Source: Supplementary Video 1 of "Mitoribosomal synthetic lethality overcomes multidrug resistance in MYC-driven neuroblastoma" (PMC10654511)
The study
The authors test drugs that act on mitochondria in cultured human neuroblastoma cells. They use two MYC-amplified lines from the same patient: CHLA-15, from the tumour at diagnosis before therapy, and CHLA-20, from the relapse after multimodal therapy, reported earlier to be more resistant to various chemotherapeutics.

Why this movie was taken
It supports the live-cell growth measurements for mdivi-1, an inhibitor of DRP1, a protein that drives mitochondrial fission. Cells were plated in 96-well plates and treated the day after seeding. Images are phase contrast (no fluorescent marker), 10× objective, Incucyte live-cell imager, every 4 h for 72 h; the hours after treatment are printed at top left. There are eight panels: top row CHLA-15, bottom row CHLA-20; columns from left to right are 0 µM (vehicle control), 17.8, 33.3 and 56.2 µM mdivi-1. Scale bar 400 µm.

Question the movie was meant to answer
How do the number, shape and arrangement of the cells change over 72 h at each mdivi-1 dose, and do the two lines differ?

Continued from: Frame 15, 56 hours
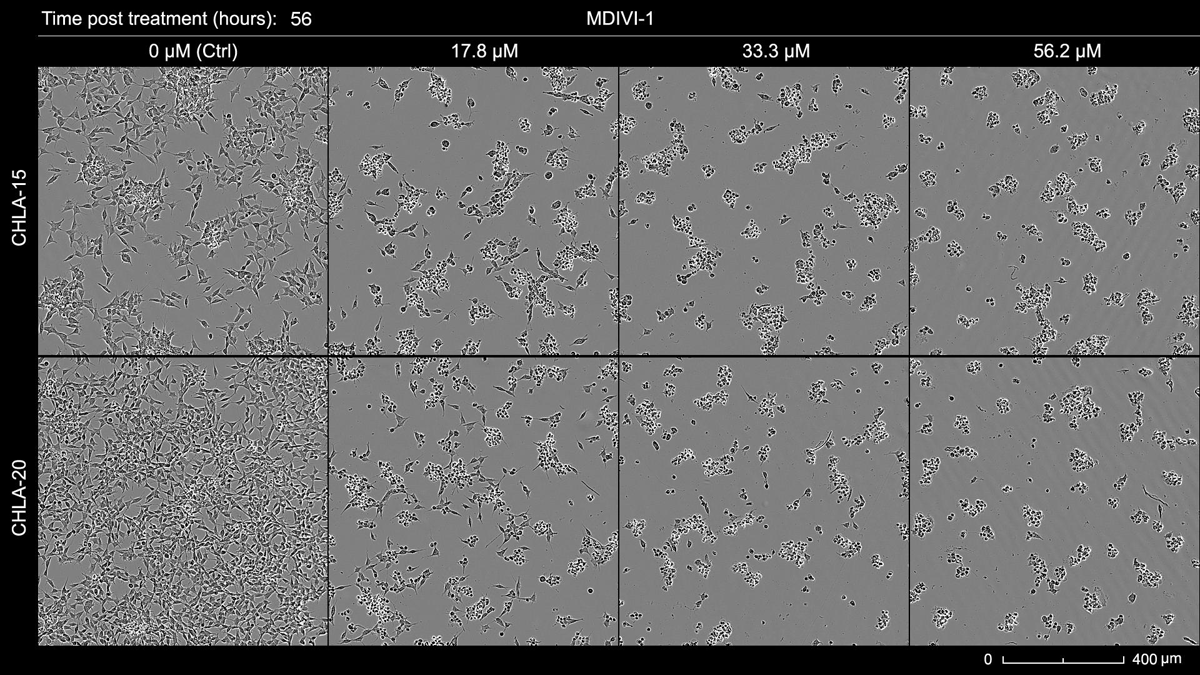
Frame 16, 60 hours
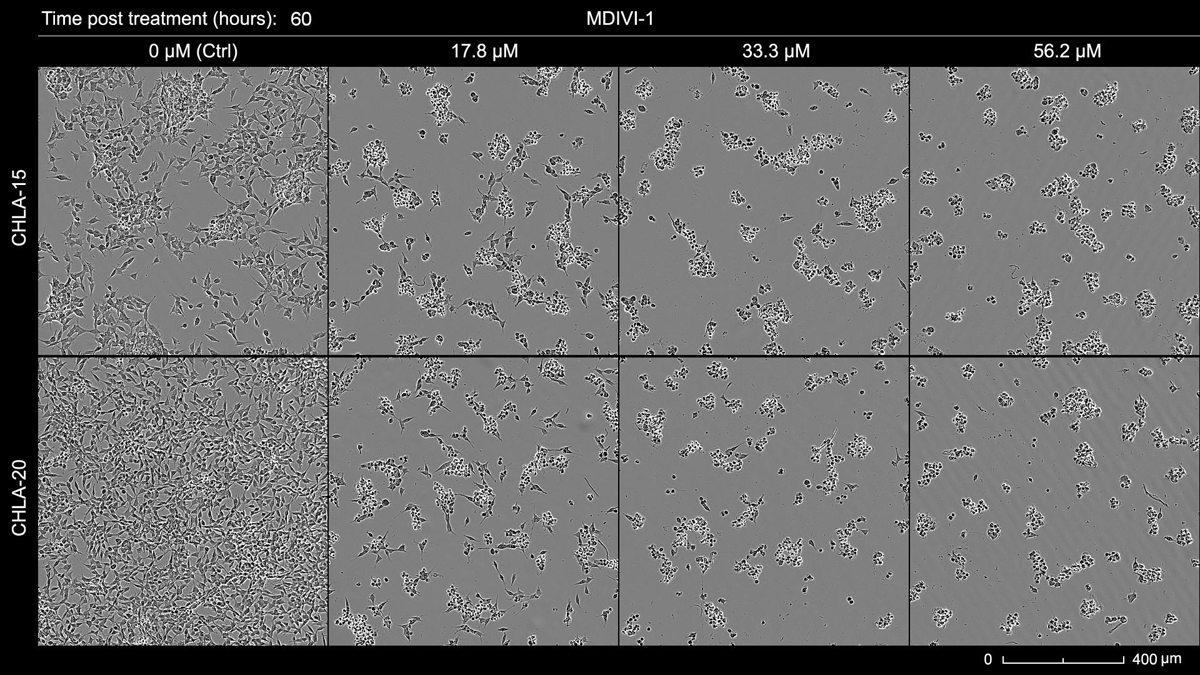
The CHLA-20 control cells, with little plastic left to claim, now pack rather than spread. Their sheet becomes denser, especially in its lower half, and individual cells occupy less area while most stay flat and pointed. Continued division is the likeliest cause, although cells moving in from outside the field could add to it. Crowding has therefore not visibly stopped their growth. CHLA-15 control cells are still expanding: their dense islands thicken while flat, pointed cells multiply or move in between them, so covered area rises slightly even though clear gaps remain.

At 17.8 µM, both lines show a division of roles within clumps: rounded cells fill the body, while elongated cells anchor the ends. One CHLA-20 group has spread cells radiating around a rounded core, and others extend long processes toward neighbours. Even after 60 h, some cells at this dose can still grip and protrude, so spreading is impaired unevenly rather than abolished.

At 33.3 µM, CHLA-15 clumps join into a longer chain, whereas most at 56.2 µM stay put. Neither dose shows clear net growth or mass loss.

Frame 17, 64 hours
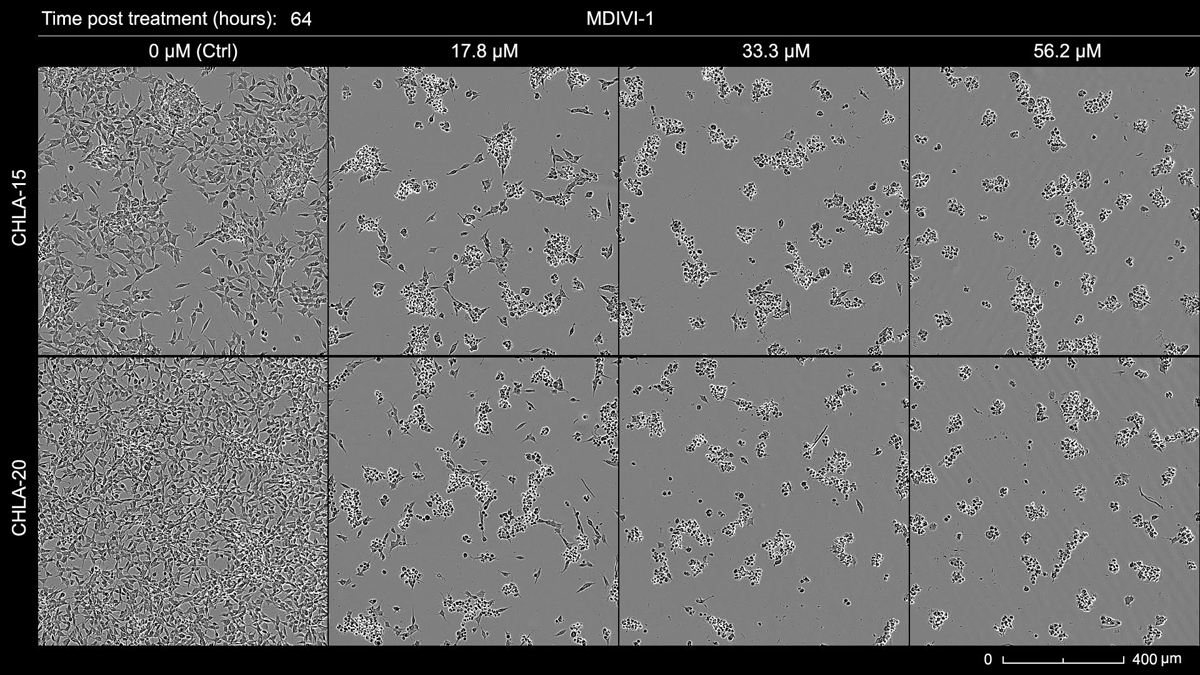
At 17.8 µM, cells of both lines can still break and remake contacts within four hours, so late exposure has not frozen them. In CHLA-15, the long chain from 60 h comes apart into a compact round clump and a separate curved one, while spindle cells lie free or bridge neighbouring clumps. CHLA-20 cells go the other way, merging into long, branched masses with fewer spread cells around them. Such opposite moves probably reflect a local tug-of-war between marginal traction and cell–cell adhesion rather than a stable line difference.

At 33.3 µM, the CHLA-15 chain that joined at 60 h shortens and separates, while some CHLA-20 clumps combine. At 56.2 µM, a few clumps link into columns but most stay put, so contact remodelling still weakens with dose.

CHLA-15 control cells occupy more of the gaps between islands and now cover about four fifths of their field, so this line keeps growing untreated, behind CHLA-20. CHLA-20 controls keep packing, with no visible growth plateau. No treated well shows clear net growth or mass loss.

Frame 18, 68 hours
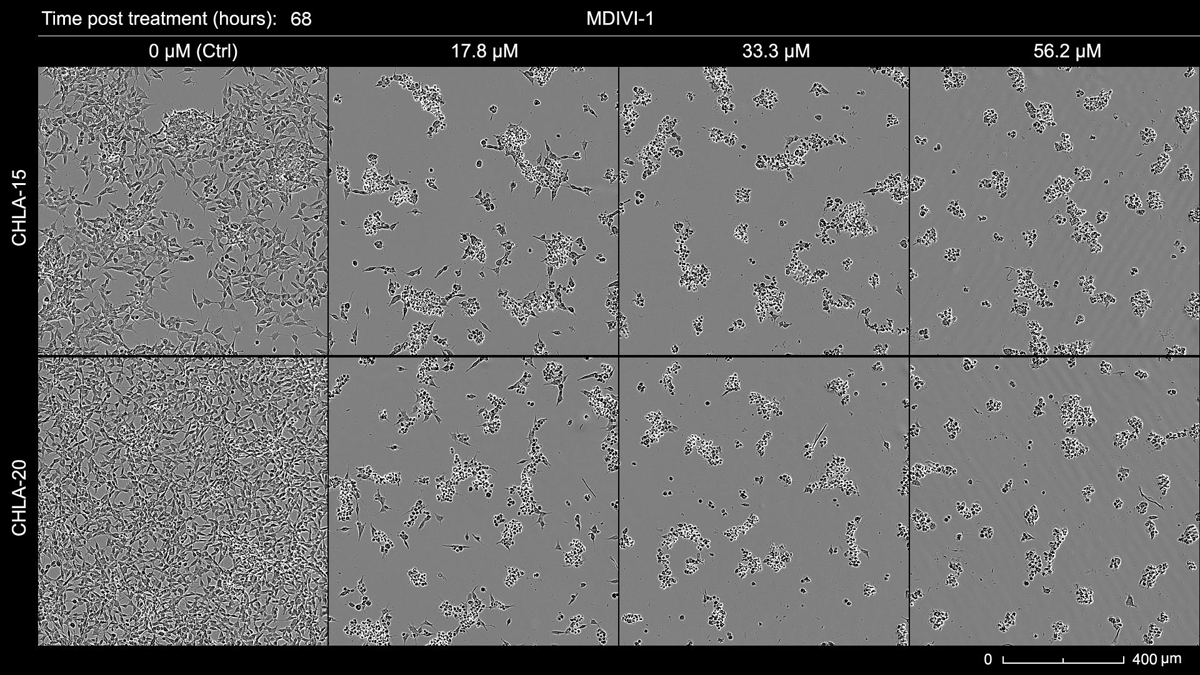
CHLA-15 cells at 17.8 µM again gather as a group: a star-shaped clump and the loose, spread cells beside it at 64 h are now one long mass, with pointed cells radiating from one end. Those marginal cells probably still build adhesions and pull, while cell–cell contacts carry the rounded cells along. In CHLA-20 at this dose, the branched mass partly separates into a clump and a column, so both lines keep alternating between joining and parting.

At 33.3 µM, a CHLA-15 clump stretches into a chain, and CHLA-20 cells form an arc and a new column. At 56.2 µM, CHLA-15 columns that linked by 64 h shorten or separate, so even there contacts stay reversible, though most clumps hold position.

CHLA-15 control cells keep filling their field. One bare area opens beside a dense island, probably as that island pulls its cells in, but flat, pointed cells close more space elsewhere, so total cover still rises. The CHLA-20 control sheet stays packed, while no treated well shows clear net growth or mass loss.

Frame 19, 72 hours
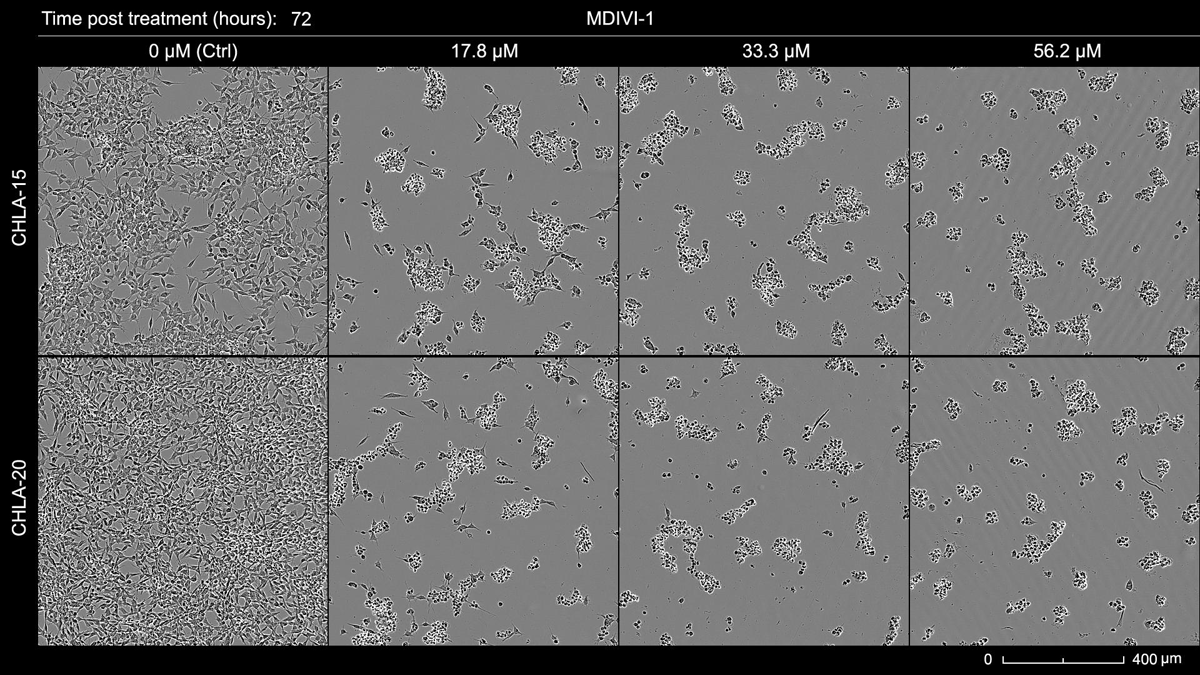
After 72 h, mdivi-1-treated cells have largely stopped expanding, yet those at 17.8 µM still actively remodel their contacts. The long CHLA-15 mass from 68 h has parted into separate clumps, while elsewhere in that well pointed cells string into a chain and stretch bridges between clumps. In CHLA-20, the tall column breaks up and several spindle cells lie spread on bare plastic. Retained traction in these cells probably keeps pulling aggregates apart as well as together.

At 33.3 µM, two CHLA-15 clumps link while the hooked chain barely changes; at 56.2 µM most clumps hold position in both lines. Contact turnover thus falls with dose, while intact clumps and limited debris fit arrest, or division balanced by death, better than mass lysis.

CHLA-15 controls keep multiplying and now cover nearly nine tenths of their field, with a few gaps left; CHLA-20 stays packed, too crowded to judge further growth by eye. Treated cells cover only about a quarter to a third at every dose. The relapse line's clearest advantage under drug was delayed rounding at 17.8 µM, not sustained growth. Recovery after washout and DRP1 dependence remain untested here.

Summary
These neuroblastoma cells balance grip on the plastic, which supports spreading and crawling, against adhesion to one another, while division adds cells. At 0 h both lines were attached and partly spread in every well. Controls stayed flat and multiplied: CHLA-20 formed a nearly continuous sheet by 56–60 h and then packed, while CHLA-15 grew through islands, faster after about 44 h, and covered nearly nine tenths of its field by 72 h.

Mdivi-1 tipped the balance early. At 33.3 and 56.2 µM, some cells rounded within 4–12 h, and clumps formed by 24 h with little growth. At 17.8 µM both lines first multiplied, about 1.5-fold by 24 h, then stalled. CHLA-15 mixed spread cells with clumps, whereas CHLA-20 stayed mostly spread until 32 h and heaped widely from 40 h. Thereafter clumps kept joining and parting, most at 17.8 µM and least at 56.2 µM, and covered area shrank to about a quarter to a third at every dose. Weakened adhesion probably explains the rounding; mitochondria and DRP1 activity were not visible.

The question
The movie answers this partly. Dose effects on shape and arrangement are clear: compare 0, 32 and 72 h, where controls become flat, crowded layers and treated cells become separated, rounded clumps. All three doses suppress expansion in both lines by 72 h, the lowest only after a day of growth. The line difference is modest: CHLA-20 resists rounding at 17.8 µM at 32 h, but largely loses that advantage by 48–60 h. Its control also grows denser, as it does in the companion doxycycline movie.

Exact numbers, and whether cells die, are not answered. Clumped cells overlap, and smaller covered area is not itself cell loss. Limited debris argues against mass lysis, but arrest, gradual death, death inside clumps and detachment remain possible; the authors' conclusion of cell death needs a death marker. Only one field per condition is shown.

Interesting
1. At 33.3 and 56.2 µM rounding precedes the obvious growth gap (4–12 h versus 24–32 h). Adhesion or the cytoskeleton may be an early target. The order is fairly certain, the cause uncertain. In breast and colon cancer cells mdivi-1 detaches viable cells without needing DRP1, and in the breast cells through complex I (PMC11187114); it also binds tubulin (PMC8137698). Doxycycline, which blocks mitochondrial translation, ends in similar clumps in the companion movie, so clumping is not specific to DRP1. Measure respiration, microtubules and focal adhesions over 0–12 h; if mdivi-1 still rounds DRP1-depleted cells, another target contributes.

2. CHLA-20 rounds late at 17.8 µM. The relapse line may buffer stress temporarily through metabolic reserve or drug handling. The delay is moderately certain, its cause a guess. Replicate at matched density with finer doses, measuring respiratory reserve and intracellular drug; replenish drug or wash it out to test persistence and recovery.

3. Some cells at 17.8 µM stay spindle-shaped through 72 h and flank or bridge rounded clumps. They could be a more mesenchymal-like, tolerant state, known in other neuroblastoma (PMC11648246), or simply cells at clump edges. Their persistence as a group is clear, their identity unknown. Track single cells, stain for PHOX2B and vimentin with a death dye, then sort and rechallenge them.

